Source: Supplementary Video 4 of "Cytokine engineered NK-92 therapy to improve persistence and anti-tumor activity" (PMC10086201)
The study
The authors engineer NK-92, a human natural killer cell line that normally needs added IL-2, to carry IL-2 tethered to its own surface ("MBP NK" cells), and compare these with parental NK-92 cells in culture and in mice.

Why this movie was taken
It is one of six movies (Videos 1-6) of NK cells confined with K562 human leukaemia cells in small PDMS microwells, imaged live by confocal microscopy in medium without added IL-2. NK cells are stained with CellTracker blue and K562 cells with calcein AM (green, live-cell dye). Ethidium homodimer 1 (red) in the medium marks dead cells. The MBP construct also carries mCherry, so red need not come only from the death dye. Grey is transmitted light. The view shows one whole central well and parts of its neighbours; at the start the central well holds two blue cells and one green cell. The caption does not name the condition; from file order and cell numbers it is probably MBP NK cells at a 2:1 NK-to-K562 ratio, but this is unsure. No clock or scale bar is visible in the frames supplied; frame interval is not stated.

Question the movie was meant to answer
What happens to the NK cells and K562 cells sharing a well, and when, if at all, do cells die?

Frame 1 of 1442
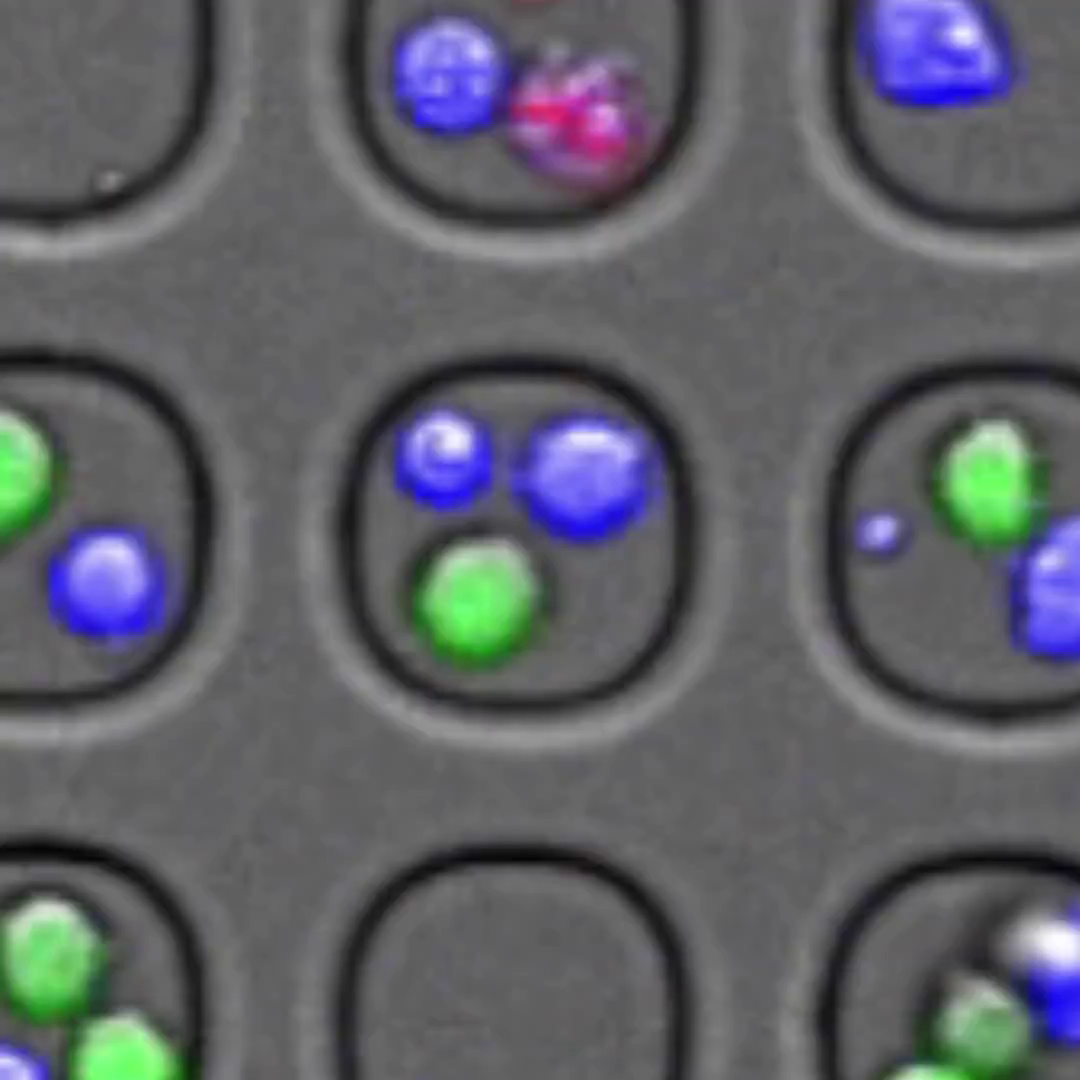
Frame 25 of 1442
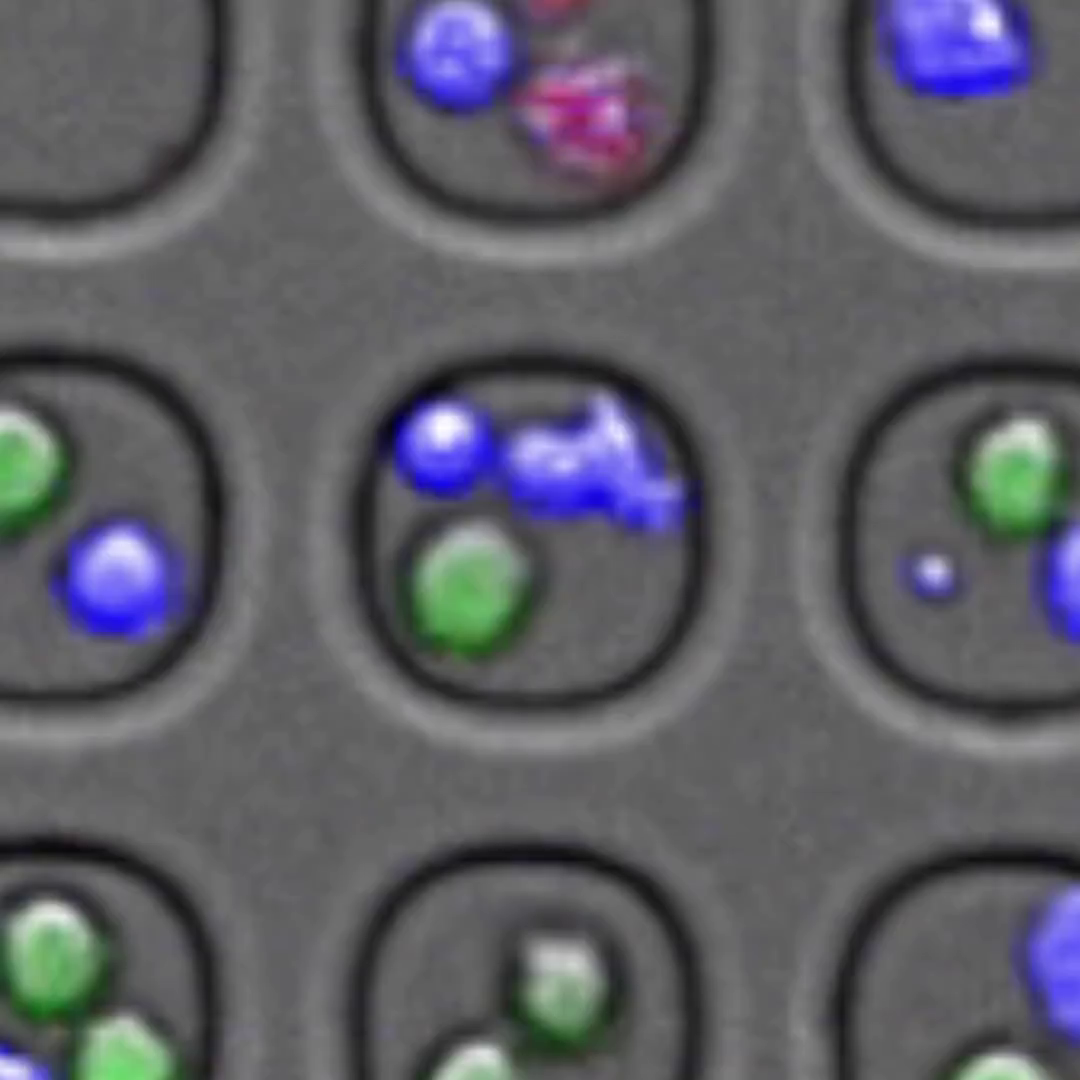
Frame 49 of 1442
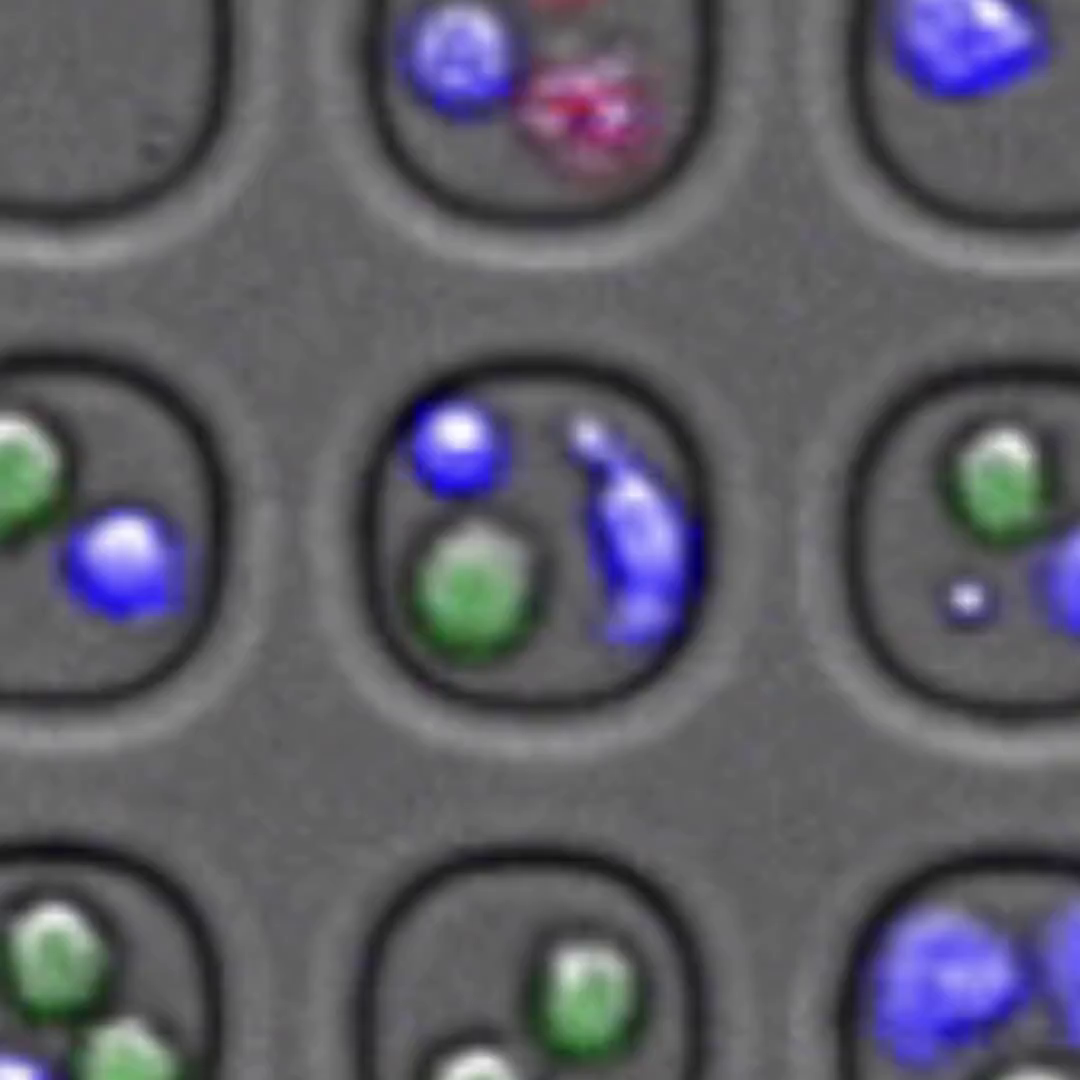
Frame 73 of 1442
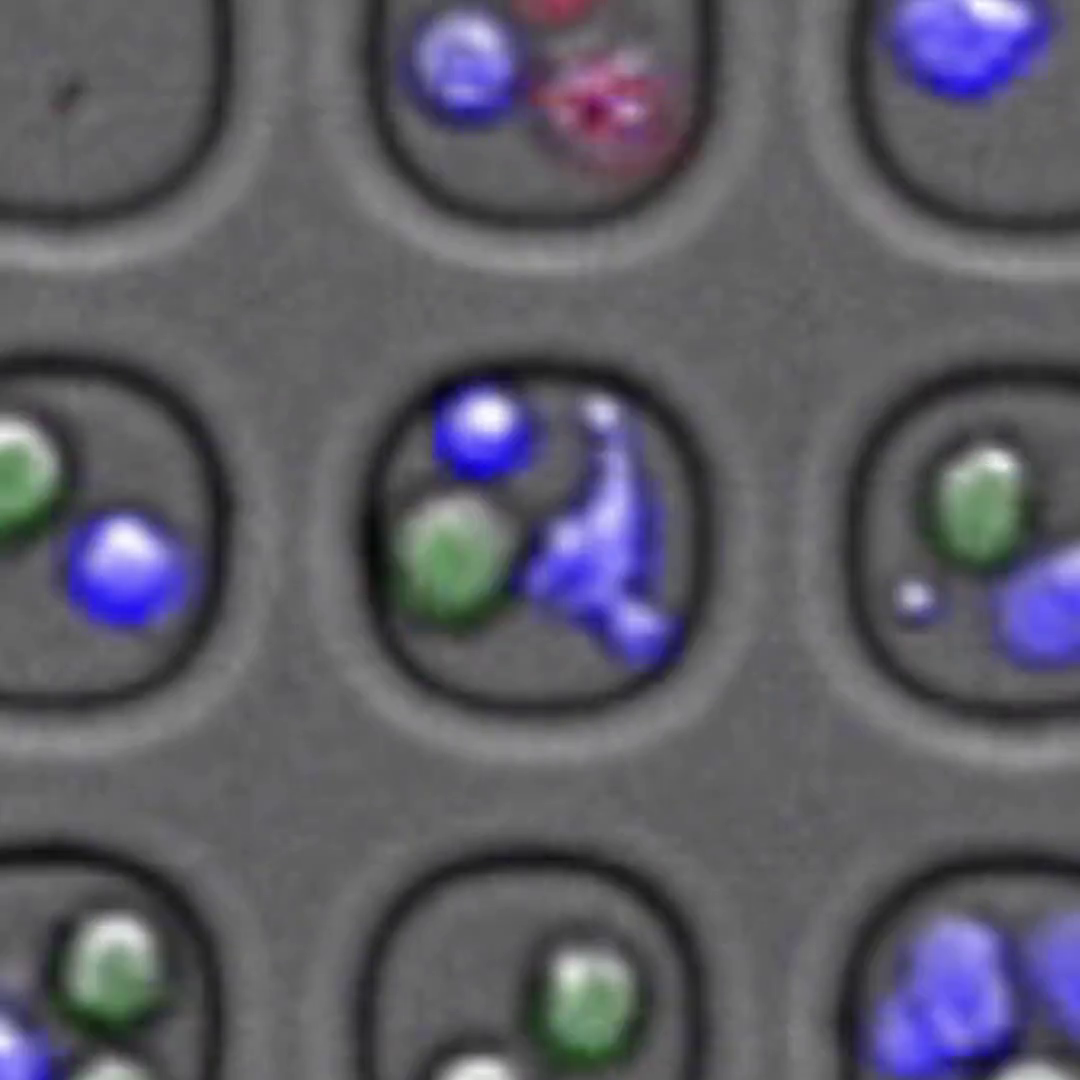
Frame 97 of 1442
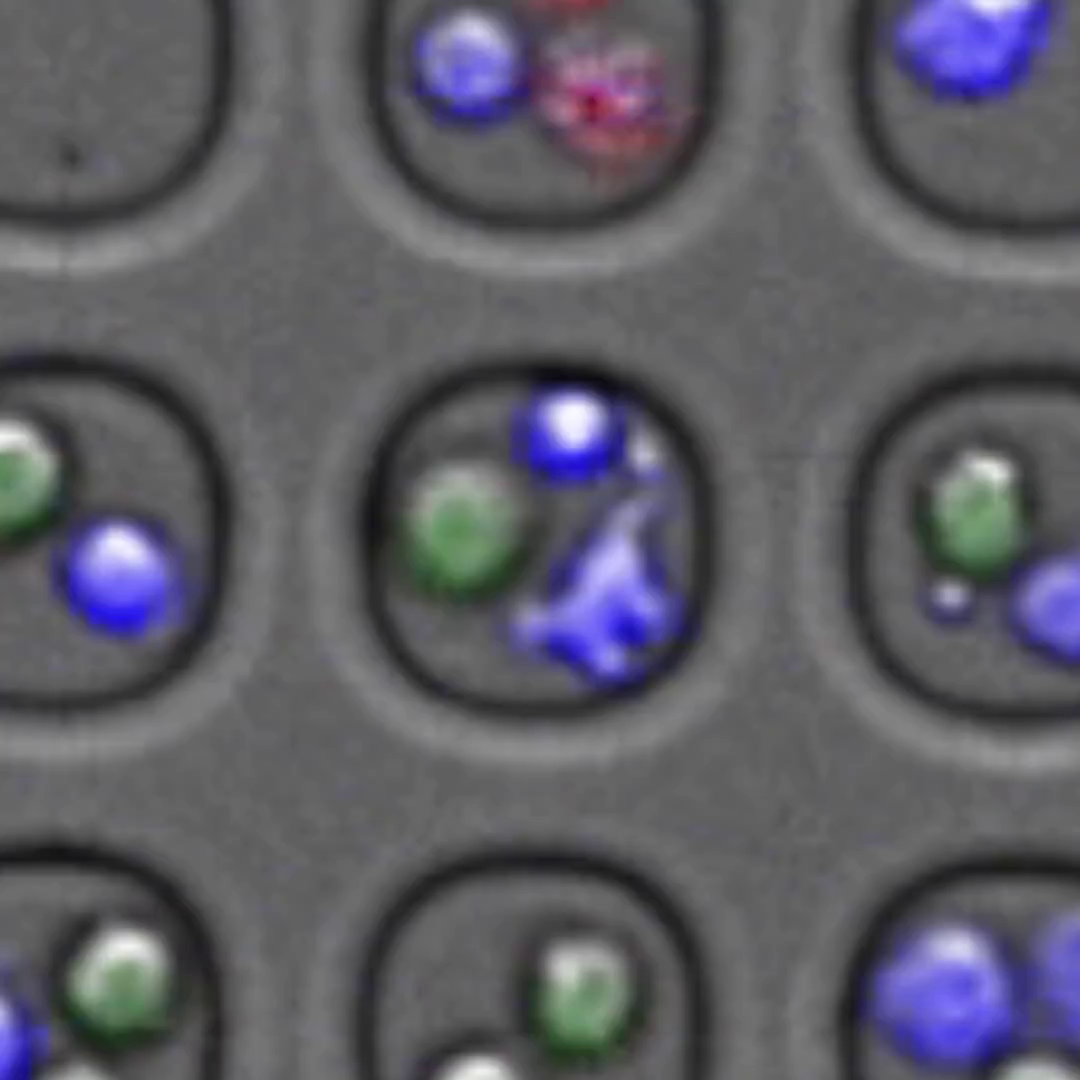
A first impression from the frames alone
A K562 cell lost its calcein abruptly with no NK contact seen in any supplied frame. Seen: a gap separates the NK cell from its K562 neighbour in the supplied frames through about 782. By 817 the target has lost its calcein in one step, with no visible bleb before it. The K562 cell in the well below also died, and no NK cell was visible against it except a blurred CellTracker-labelled object near 193. Known: perforin killing needs a synapse. Inference: either contacts were missed (cropping, out of plane, between images), or some deaths are independent of contact, through soluble factors, light, or stress in a small sealed volume. If so, the central death cannot be credited to NK killing by default.

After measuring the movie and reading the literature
Leukaemia cell dies; no firm contact seen
A leukaemia cell sharing a small well with one killer cell suddenly lost its live-cell dye although none of 33 images showed the two firmly attached, but it was cut off by the picture edge and they came very close in 8 of those images, so contact cannot be ruled out.

What would settle this cannot be done here: there is no whole target-only well, no z-stack and no uncropped field. The target is cut by the image edge in all 33 images before it dies, so contact on its hidden side was never visible. Cause is untested.

What is seen is one K562 cell dying abruptly. Video 4 has 61 distinct images; calcein vanishes in one step, 769 to 793, in focus, and red builds up afterwards. That fits membrane failure rather than bleaching.

A firm NK conjugate is seen in 0 of 33 images. A constant gap, however, is not supported: the masks come within 6 px in 8 of 33 images on a cell about 120 px high, and rims touch at 577, 673 and 697. Against contact, 25 of 33 gaps are wider, including the last two. The measure detects the conjugate in Video 2 (27 of 34 images at 3 px or less) but misses the overlap in Video 4 centre (0 of 17), so it cannot prove absence. The K562 in the well below had a blurred NK-coloured object over it at 193 and a bleb from about 265, and lost calcein by 505.

Of 8 K562 measured in Videos 4-6, 7 lost calcein, 4 of them with no firm contact in view; only one of those four, Video 5 centre, lay in a whole well. In Videos 1-3, 6 of 6 measured K562 kept calcein, at least three despite repeated close contact, though green also vanished from two other wells there, unexplained.

The two movie sets differ in imaging as well as NK type. Calcein intensity fell early to 0.29-0.43 in 7 of 7 K562 of Videos 4-6 and 0.58-0.83 in 6 of 6 of Videos 1-3. Green later recovered, so this is not simple bleaching, and one K562 with no NK cell in view dimmed most yet survived. Session and NK type cannot be separated.

For this one target I favour unseen or brief contact (about 50%), then session stress (about 40%), then soluble factors (about 10%). The central death should not be included in the doubt: an NK cell overlapped that K562.

The paper scores lysis per well; in Figure 5, the passages read and the supplement I found no contact log or target-only microwell. PMC5562680 already warned that bystander and direct killing are hard to separate in such wells, and PMC4820656 measured few-percent spontaneous death. What is left is a specific instance of a known caveat.

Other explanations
1. Stress of the targets in this imaging session (light, handling, batch), independent of contact: about 40%, untested. FOR: after four image steps calcein intensity was 0.29-0.43 of its start in 7 of 7 measurable K562 of Videos 4-6, against 0.58-0.83 in 6 of 6 of Videos 1-3; background medians differ, 89-97 against 69-72 at the first image. Of the 8 K562 measured in Videos 4-6, 7 lost calcein; of 6 in Videos 1-3, none. AGAINST: Video 5 top-left K562 (cropped, no NK cell in view) dimmed most (0.29) yet kept calcein to 1441; green later rises again, so the dimming is not simple bleaching and may be focus or display; some parental K562 signal also vanished (Video 2 bottom-left by 1105, Video 3 top by 217), leaving or death not resolved. Session and NK type cannot be separated.

2. Soluble killing factors: about 10%, untested. FOR: more granzyme B and perforin in MBP supernatant. AGAINST: no test separates secretion from contact here.

3. Focus, bleaching or display causing the one-step loss: under 2%. AGAINST: one step, cell in focus, red follows.

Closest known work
Nearest, PMC5562680 (passages opened): NK-92MI and MCF7 cells in PDMS microwells; says z-movement made conjugates hard to identify and close proximity made bystander killing hard to separate from direct killing. Same caveat and platform type; differs in target and gives no such single case in the passages read.
PMC4820656 (passages opened): NK-K562 microwells with spontaneous target death measured, only a few percent of wells; spontaneous death not excluded for some late kills. Differs: primary NK cells, control measured.
PMC3464457 (passages opened): calcein leakage as readout, target-only wells as intrinsic control.
PMC8410835 (abstract only): additive sublethal hits by T cells. PMC7519227 (abstract only): NK-secreted attack particles. Both are leads only.
Left as new: only the specific instance in these movies, and the early-dimming difference (7 of 7 against 6 of 6) between the MBP and parental movies.

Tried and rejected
Finer time course: impossible, 61 distinct images. Mask gap as sole contact test: rejected, it misses overlap in Video 4 centre. Light alone as full cause: weakened by the 1 surviving K562 in Video 5 top-left. Swelling before death: green area rose 9960 to 14600 px in Video 5 centre, but green area also follows brightness and the left target is cropped, so not used. Central Video 4 death as contact-free: rejected, an NK cell overlaps that K562 well before loss at 697. Contact was not logged image by image for the two K562 in Video 6 centre, so they are not counted.

